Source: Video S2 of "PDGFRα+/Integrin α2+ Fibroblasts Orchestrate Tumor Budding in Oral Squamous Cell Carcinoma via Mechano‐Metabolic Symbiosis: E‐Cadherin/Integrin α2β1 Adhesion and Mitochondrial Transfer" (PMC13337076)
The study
The authors build a 3D organoid model of the border between tumour and stroma. Human oral squamous cell carcinoma (OSCC) cells are seeded into microcavities (200 x 50 x 150 µm) moulded in a collagen I and Matrigel gel, where they form compact nests. Cancer-associated fibroblasts (CAFs) from patients are embedded in the surrounding gel. They use it to study tumour budding, defined in pathology as single tumour cells or clusters of up to four at the invasive front.

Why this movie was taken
It is a live record of one nest with CAFs around it, used in discussing how tumour cells and CAFs behave at the nest border. Single panel, transmitted light, greyscale, no fluorescent marker. No drug treatment is mentioned. The OSCC line is not stated for this movie (CAL-27 is used in much of the paper). A white arrow is drawn on the first frame; its meaning is not given. Methods: imaging started after 24 h of co-culture, every 2 h for 72 h; no clock is visible in the frames supplied, and whether this file follows that timing exactly is unsure. Scale bar 100 µm (first frame).

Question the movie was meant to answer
How do the tumour cells and the CAFs move and interact over time at the border of the nest?

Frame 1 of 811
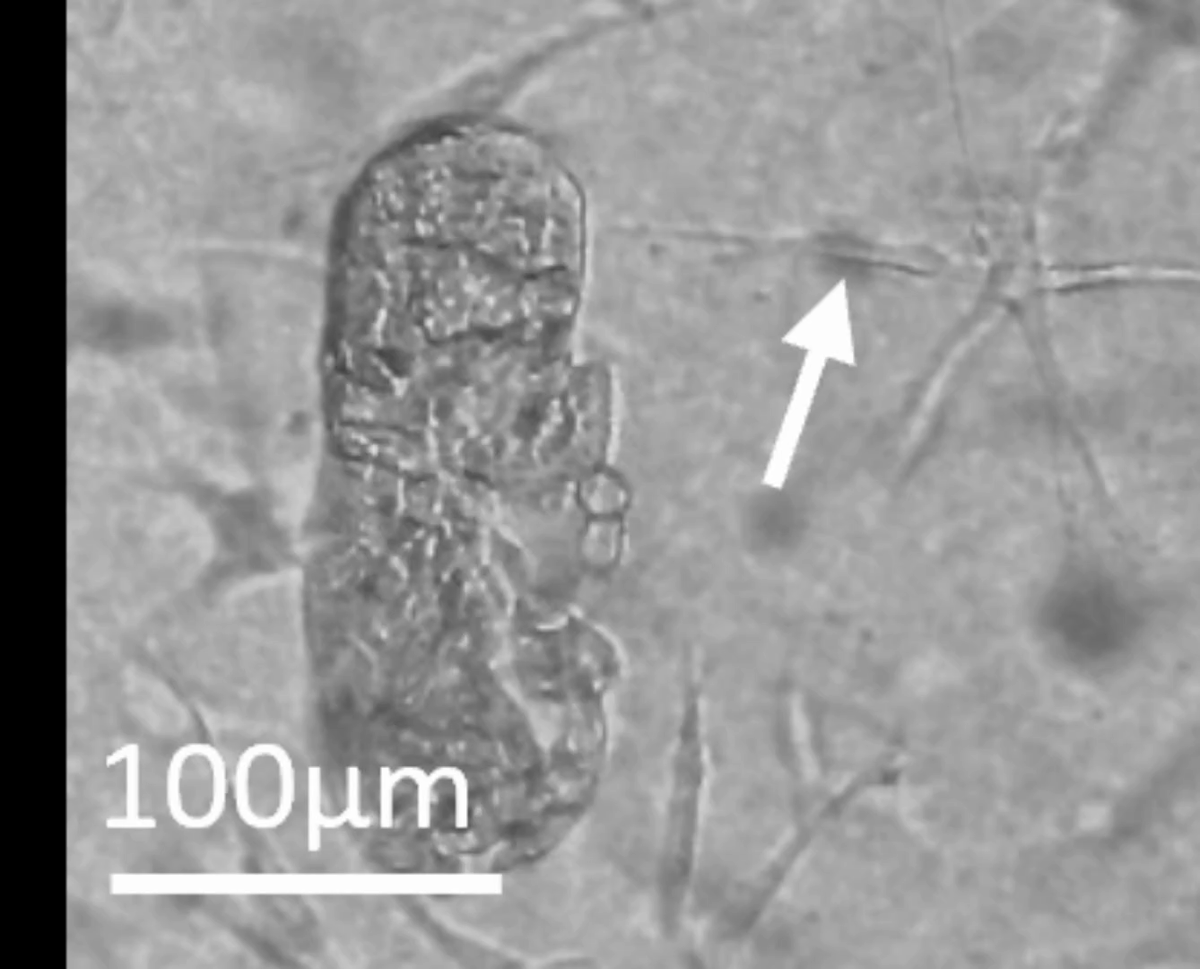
The carcinoma cells are holding together as one compact epithelial nest that still keeps the shape of its mould: close to 200 µm long, rounded at its end, with individual cell borders hard to make out, as expected when cells are packed and joined by cell-cell adhesions. The nest is already wider than the 50 µm cavity, about 65 µm near its rounded end and about 80 µm at mid-length, so its cells have probably pushed the gel aside or spread into it. On one flank, small lobes and two rounded cells or blebs sit beside a pale gap that the cells have not filled. These could be early outgrowth, loosely attached cells or dying cells; one frame cannot tell.

Around it, the CAFs have spread in the collagen-Matrigel gel into spindle and star shapes with long thin processes, so they have probably gripped the matrix through integrins and begun pulling on it. One stellate CAF abuts the smooth flank and another process meets the nest's rounded end. The arrow marks a thickened part of a CAF process that lies beside a branched CAF and runs toward the nest; its faint tip is lost within about 5 µm of the border, so contact is not certain in a single focal plane.

In other systems, CAFs loosen a tumour border by pulling and remodelling collagen, by secreting proteases and growth factors, or by leading cancer cells outward. The movie can test whether CAFs come to this border and whether tumour cells then leave, singly or in small groups. No clearly detached tumour bud is visible yet.

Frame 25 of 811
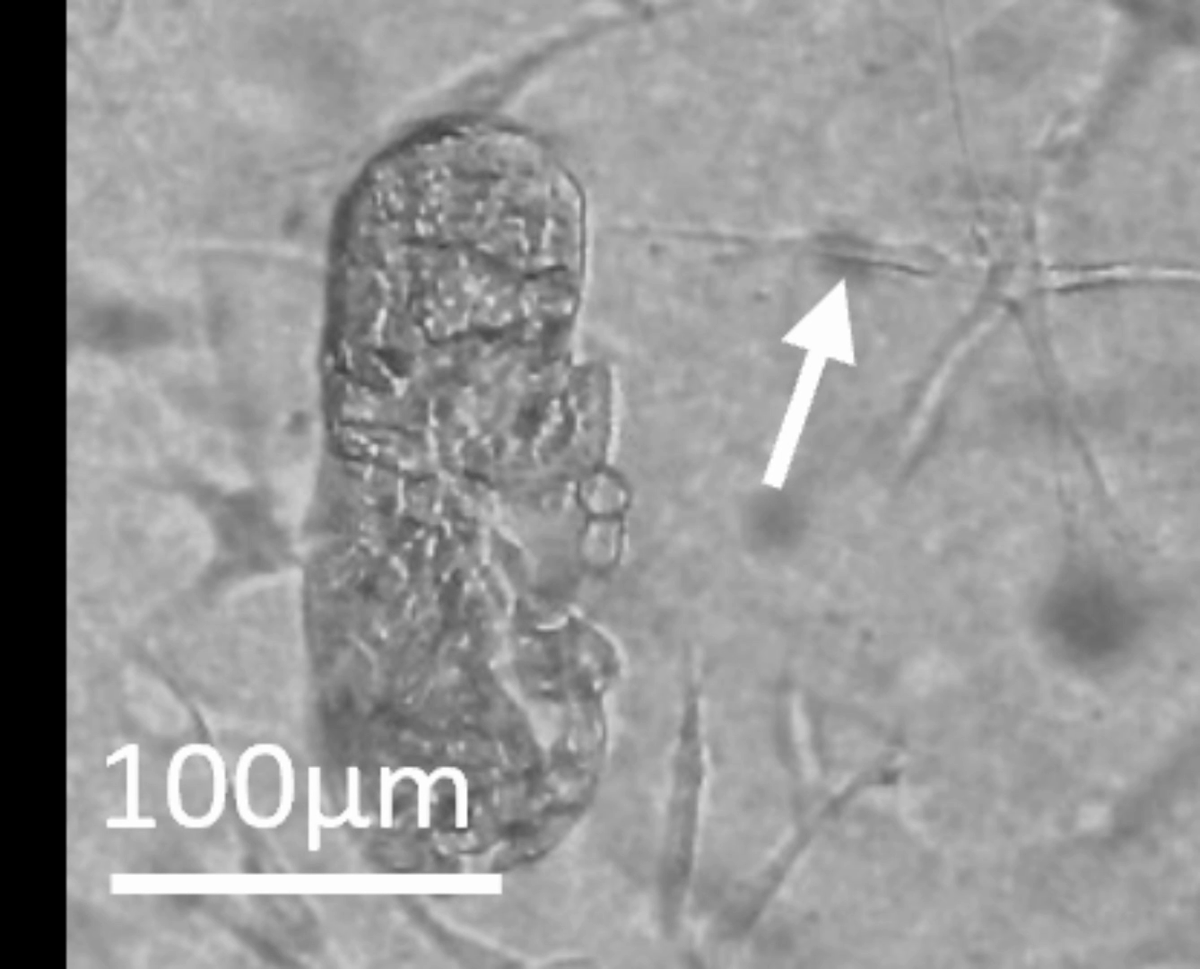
Neither the carcinoma nest nor the CAFs changed visibly over this interval. The nest keeps its outline, the two rounded bodies stay beside the unfilled gap, and the CAF processes, including the arrowed one, keep their reach and their distance from the nest.

This should not be read as a quiet border. Even the fine granular texture inside the tumour cells, where organelles and vesicles normally shift within minutes, is the same, so these frames are one exposure held on screen. The stillness therefore says nothing about cell motility or adhesion, nor does it show whether the rounded bodies are stable, dying or about to leave. Those questions wait for the next true time point.

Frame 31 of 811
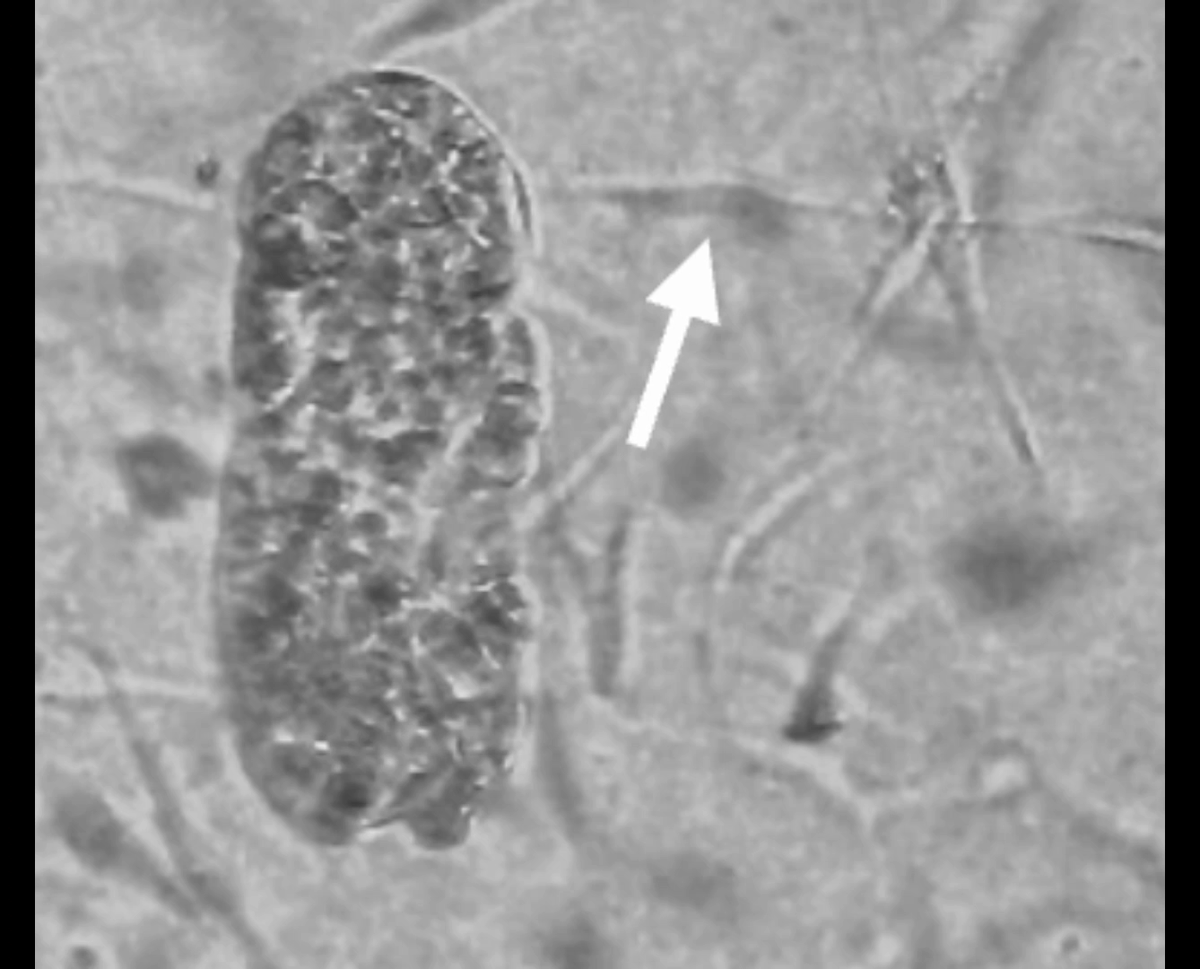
The carcinoma nest keeps its overall outline, and its ragged flank now looks more continuous, with pale material spanning the place of the gap. This could be cells spreading across it, but the focal plane has clearly changed, since the cell interiors and the nearby round bodies all look different, so closure is not established. The two rounded bodies can no longer be told apart as separate spheres; a rounded cell still sits in the lobe beside that pale area. The rounded end is slightly wider, which fits spreading, settling or refocusing. A small lobe, still attached, projects at the opposite end; it is not a bud.

The CAFs have rearranged more. New processes angle in to the uneven flank and run alongside it, while the stellate CAF on the other flank looks compact, its arms retracted or out of focus. The arrowed process has a new dense stretch nearer the nest, probably cytoplasm or a cell body moving along it, and the arrow shifted about 13 µm toward the nest with it, so it probably tracks that CAF.

The interior was redrawn completely, so this is a new time point, though the time that passed is not shown.

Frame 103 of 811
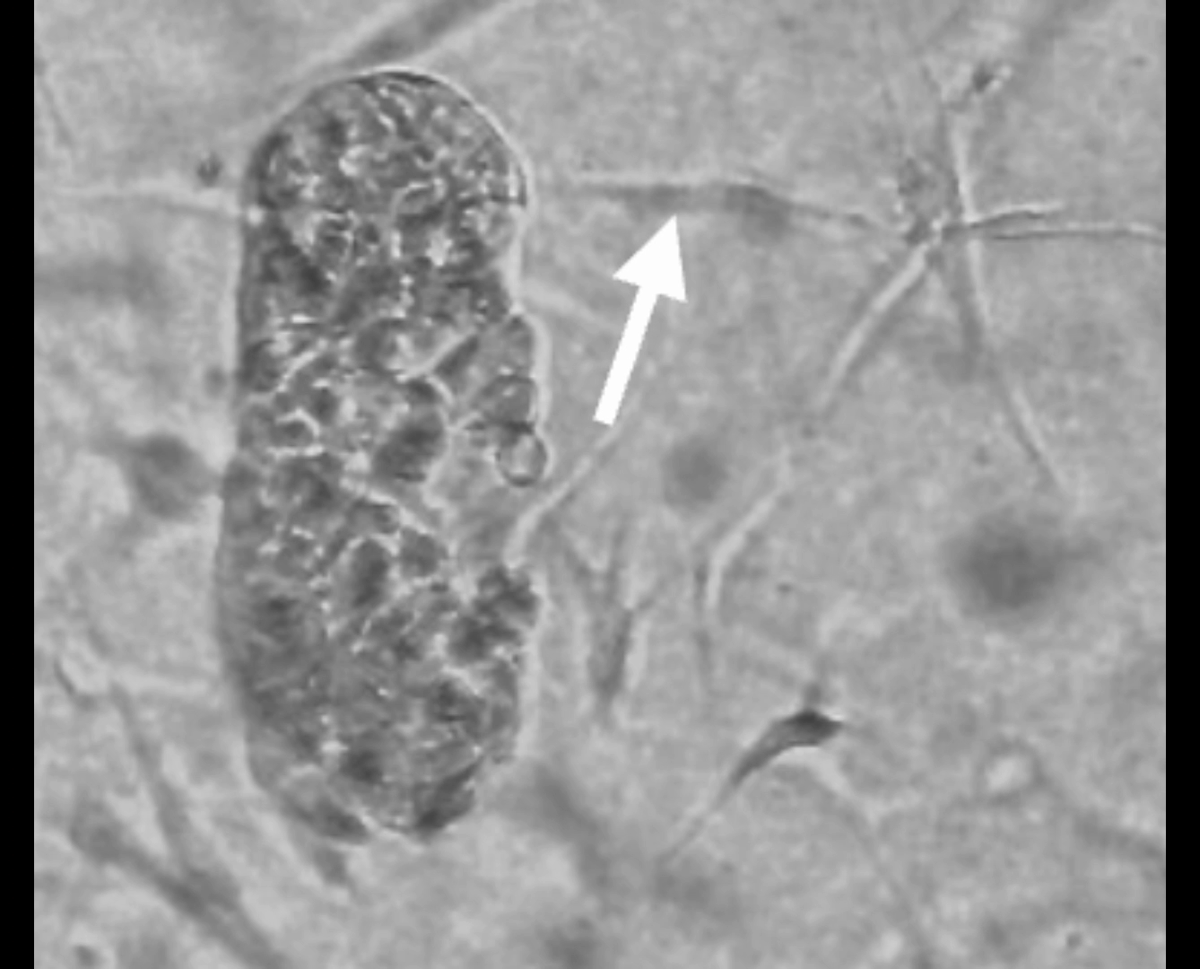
The carcinoma nest keeps remodelling its uneven flank. The pale area there first bulged outward as a lobe with a rounded cell above it, then sank back one time point later, leaving a notch and a small clear-rimmed sphere still touching the nest. The sphere lies where rounded bodies sat at the start, so it may be one of them; rounding, blebbing, division or death could explain it, and it is not a detached bud. The small lobe at the far end was smoothed back in, so protrusions so far are reversible and cohesion holds.

The CAFs are probing faster than they travel. One compact CAF kept its body in place but swapped its main process for a long one in nearly the opposite direction, while a process on the notched flank now ends in the notch and another lies along the rounded end. That could be matrix or cell contact; pulling is unproven. The arrowed process keeps its reach and its dense stretch, although the arrow itself was placed about 9 µm nearer the nest. A dark round body beneath it has not moved since the start, so it may be a separate cell out of focus and not this CAF's body.

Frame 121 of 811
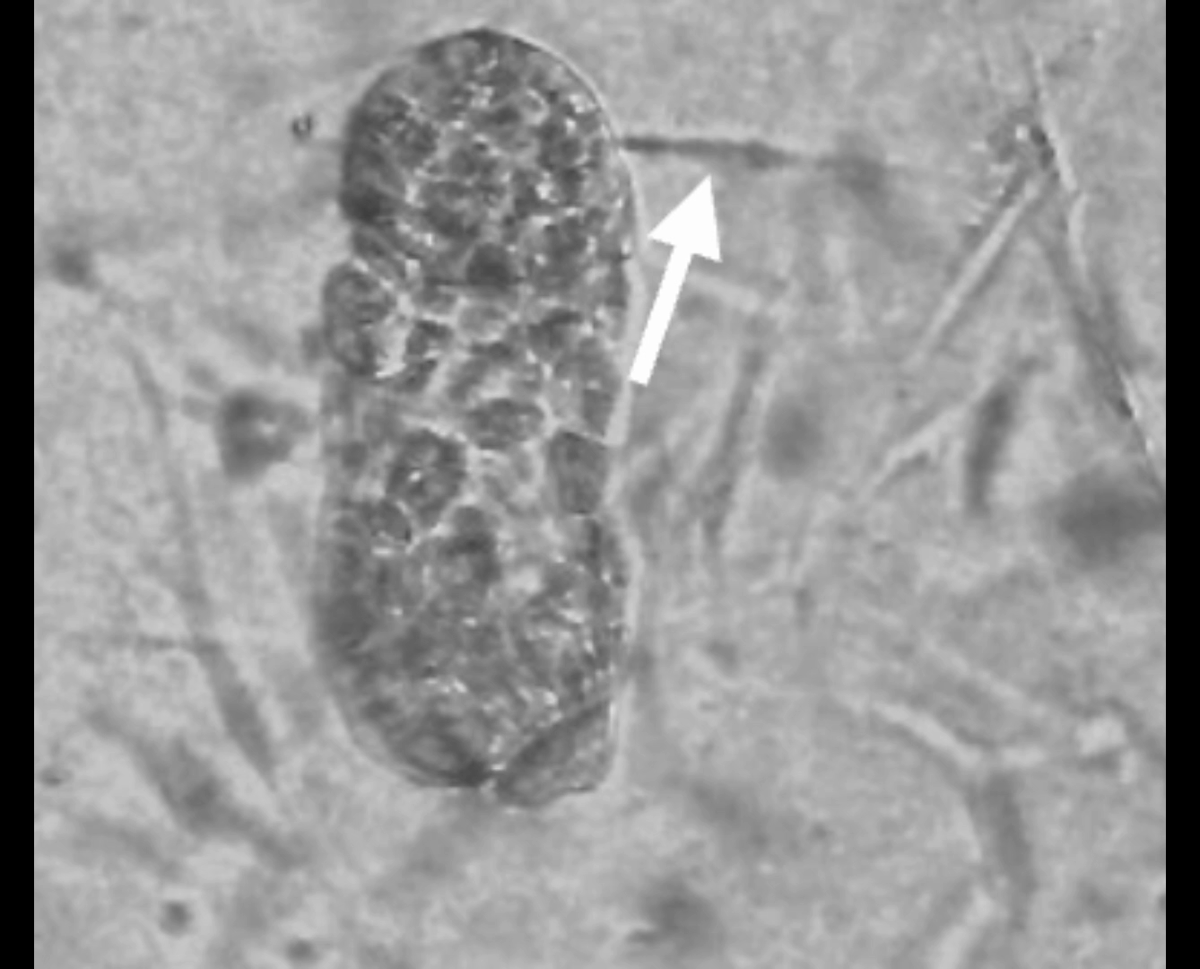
The arrowed CAF has come to the tumour border. Once whole-field drift is discounted, its tip has crossed the last gap of roughly 10 µm, and its dense spindle body now starts at the flank near the rounded end, about 20 µm closer than before. The part of the process that trailed beyond the dark round body has faded, so this looks like a cell moving forward and drawing in its rear more than a long arm stretching out. The round body itself stays in place with a gap opening between it and the spindle, which makes a separate, out-of-focus cell likelier. Overlap in depth could still mimic contact with the nest. The arrow moved about 15 µm with this advance, so it follows this CAF.

The carcinoma cells stay cohesive. The notch is nearly closed, a polygonal cell lies close to where it was, and the sphere is gone or absorbed; the CAF process that ended there is no longer visible. A lobe now bulges from the opposite, previously smooth flank and a broad cell stands out by a cleft at the far end, both attached. Cell outlines are clearer, partly from refocusing. Nest edges are therefore reshaping, away from the arrowed contact too, without budding. The nest is not visibly dented or drawn out at that contact, so pulling or leading remains untested.

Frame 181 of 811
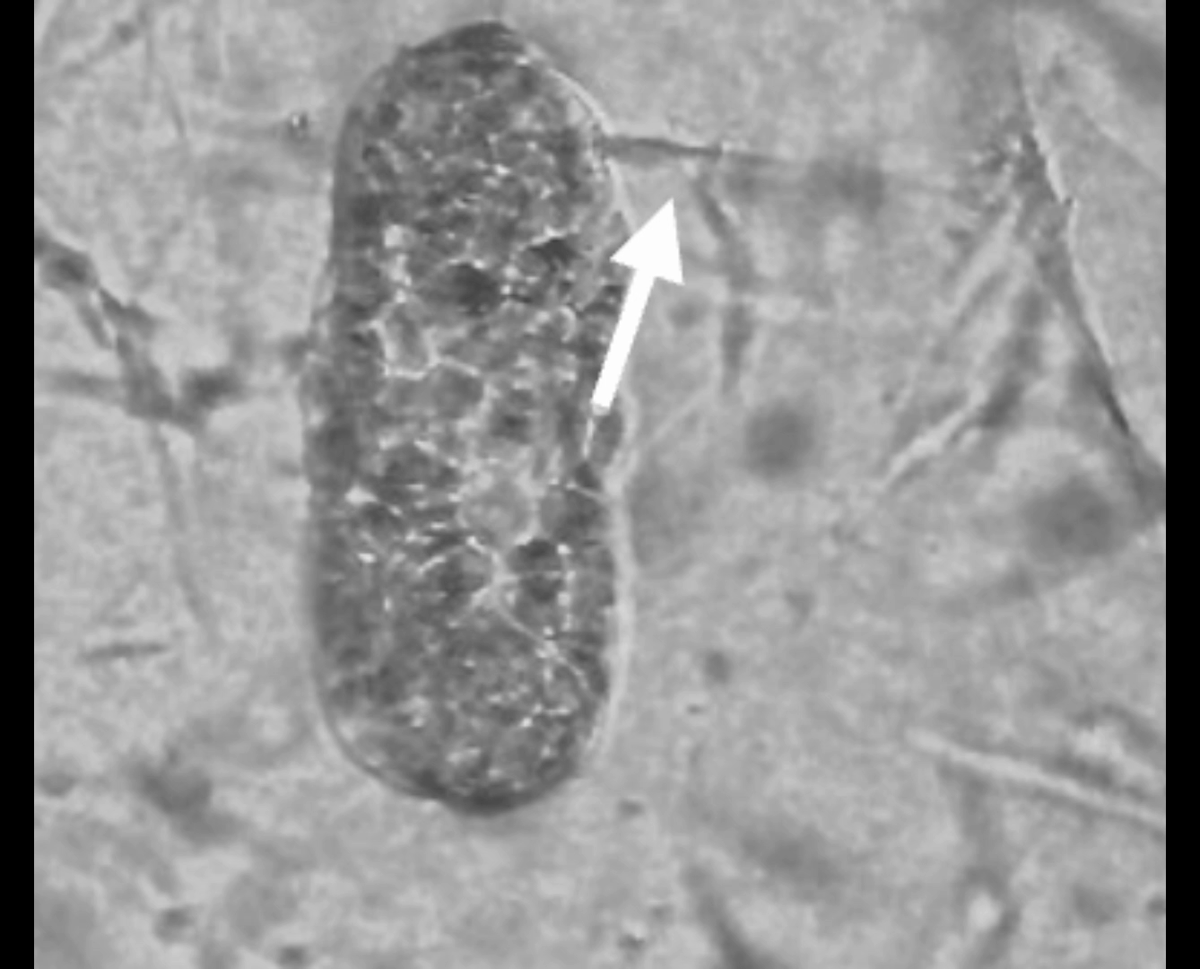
The carcinoma nest has rounded up into a smoother, cohesive capsule: the broad cell by the far-end cleft was drawn back in first, then the bulge on the flank opposite the arrow flattened. Cell-cell adhesion and cortical tension probably restore the outline, though focus may hide some lobes. No bud has left.

The arrowed CAF spindle still meets the border, but looks thinner. The nest's shoulder there is no more than about 2 µm from where it was, within the error of following it, so the contact holds without visibly pushing or pulling the border.

Other CAFs move more. The compact CAF across the nest first reached toward a neighbouring spindle, then shifted roughly 15 µm away from the nest into a branched strand. A CAF alongside the arrowed flank has lengthened or moved toward the arrowed process; their meeting may be overlap in depth. CAFs are therefore not simply converging on the tumour.

Each image has been held for 30 frames, so the whole file would contain 27 time points, or about 52 h if they are 2 h apart.

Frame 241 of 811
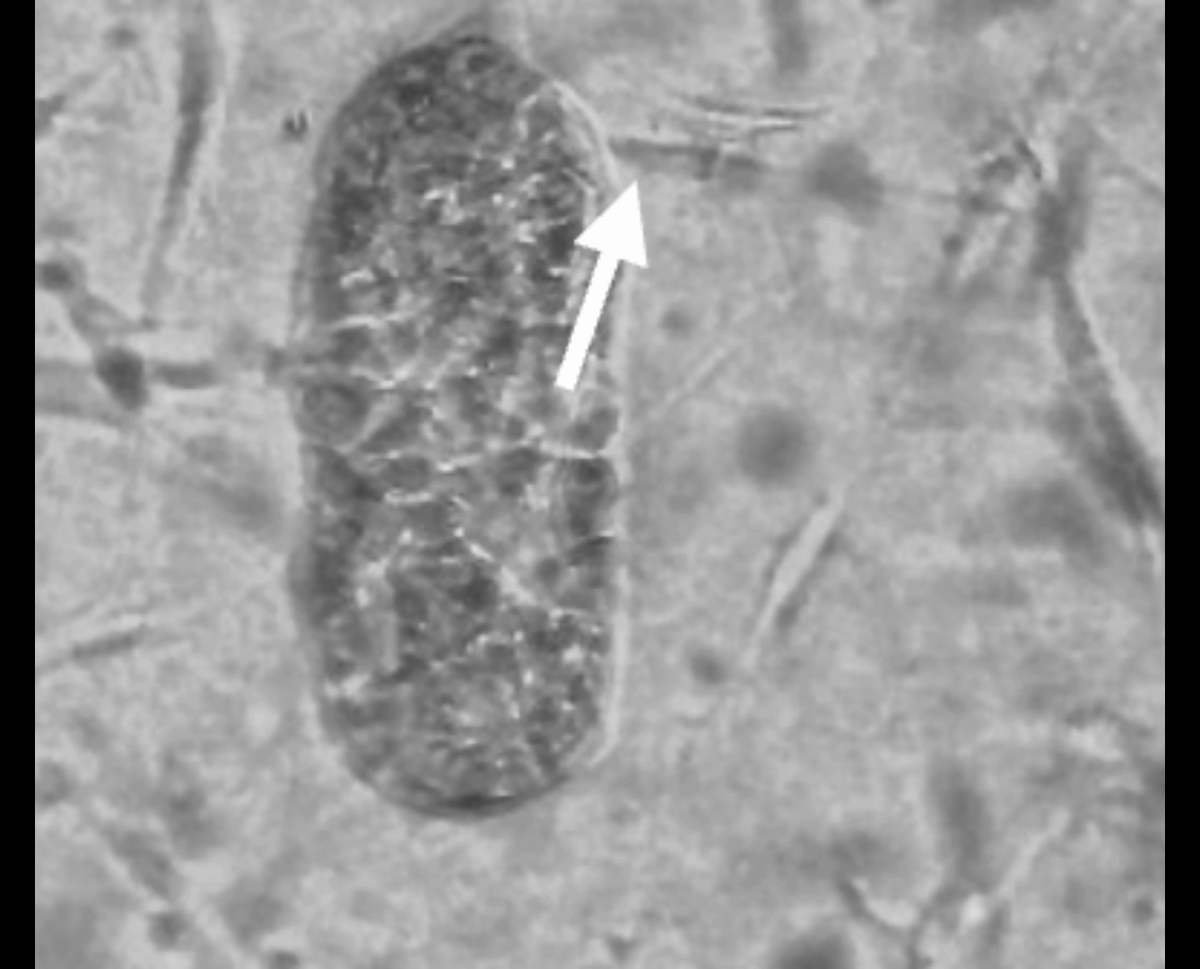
The carcinoma nest keeps remodelling its edge without losing a cell. A shallow dent on the arrowed flank deepened, then filled into a nearly straight border, while the opposite flank became scalloped: a rounded cell with a visible outline and a lower lobe now flank a small cleft, both attached. Exchange of neighbours, growth or division could push cells outward, but refocusing also changes which cells are seen.

The arrowed CAF spindle still meets the same shoulder, so this contact lasts while other CAF positions turn over. The border there lies a few micrometres farther out, close to what refocusing could produce, and the nest is neither drawn into a point nor breached. The CAF alongside first shortened and curved, then left view, so any meeting between the two was brief; a second spindle has appeared about 12 µm from the arrowed one and parallel to it, by migration or refocusing. On the opposite flank, the CAF that had moved away now has compact bodies and a straighter process aimed at the rounded cell, so it has not abandoned the nest. Contact there is probable, but whether it caused the bulge is unknown.

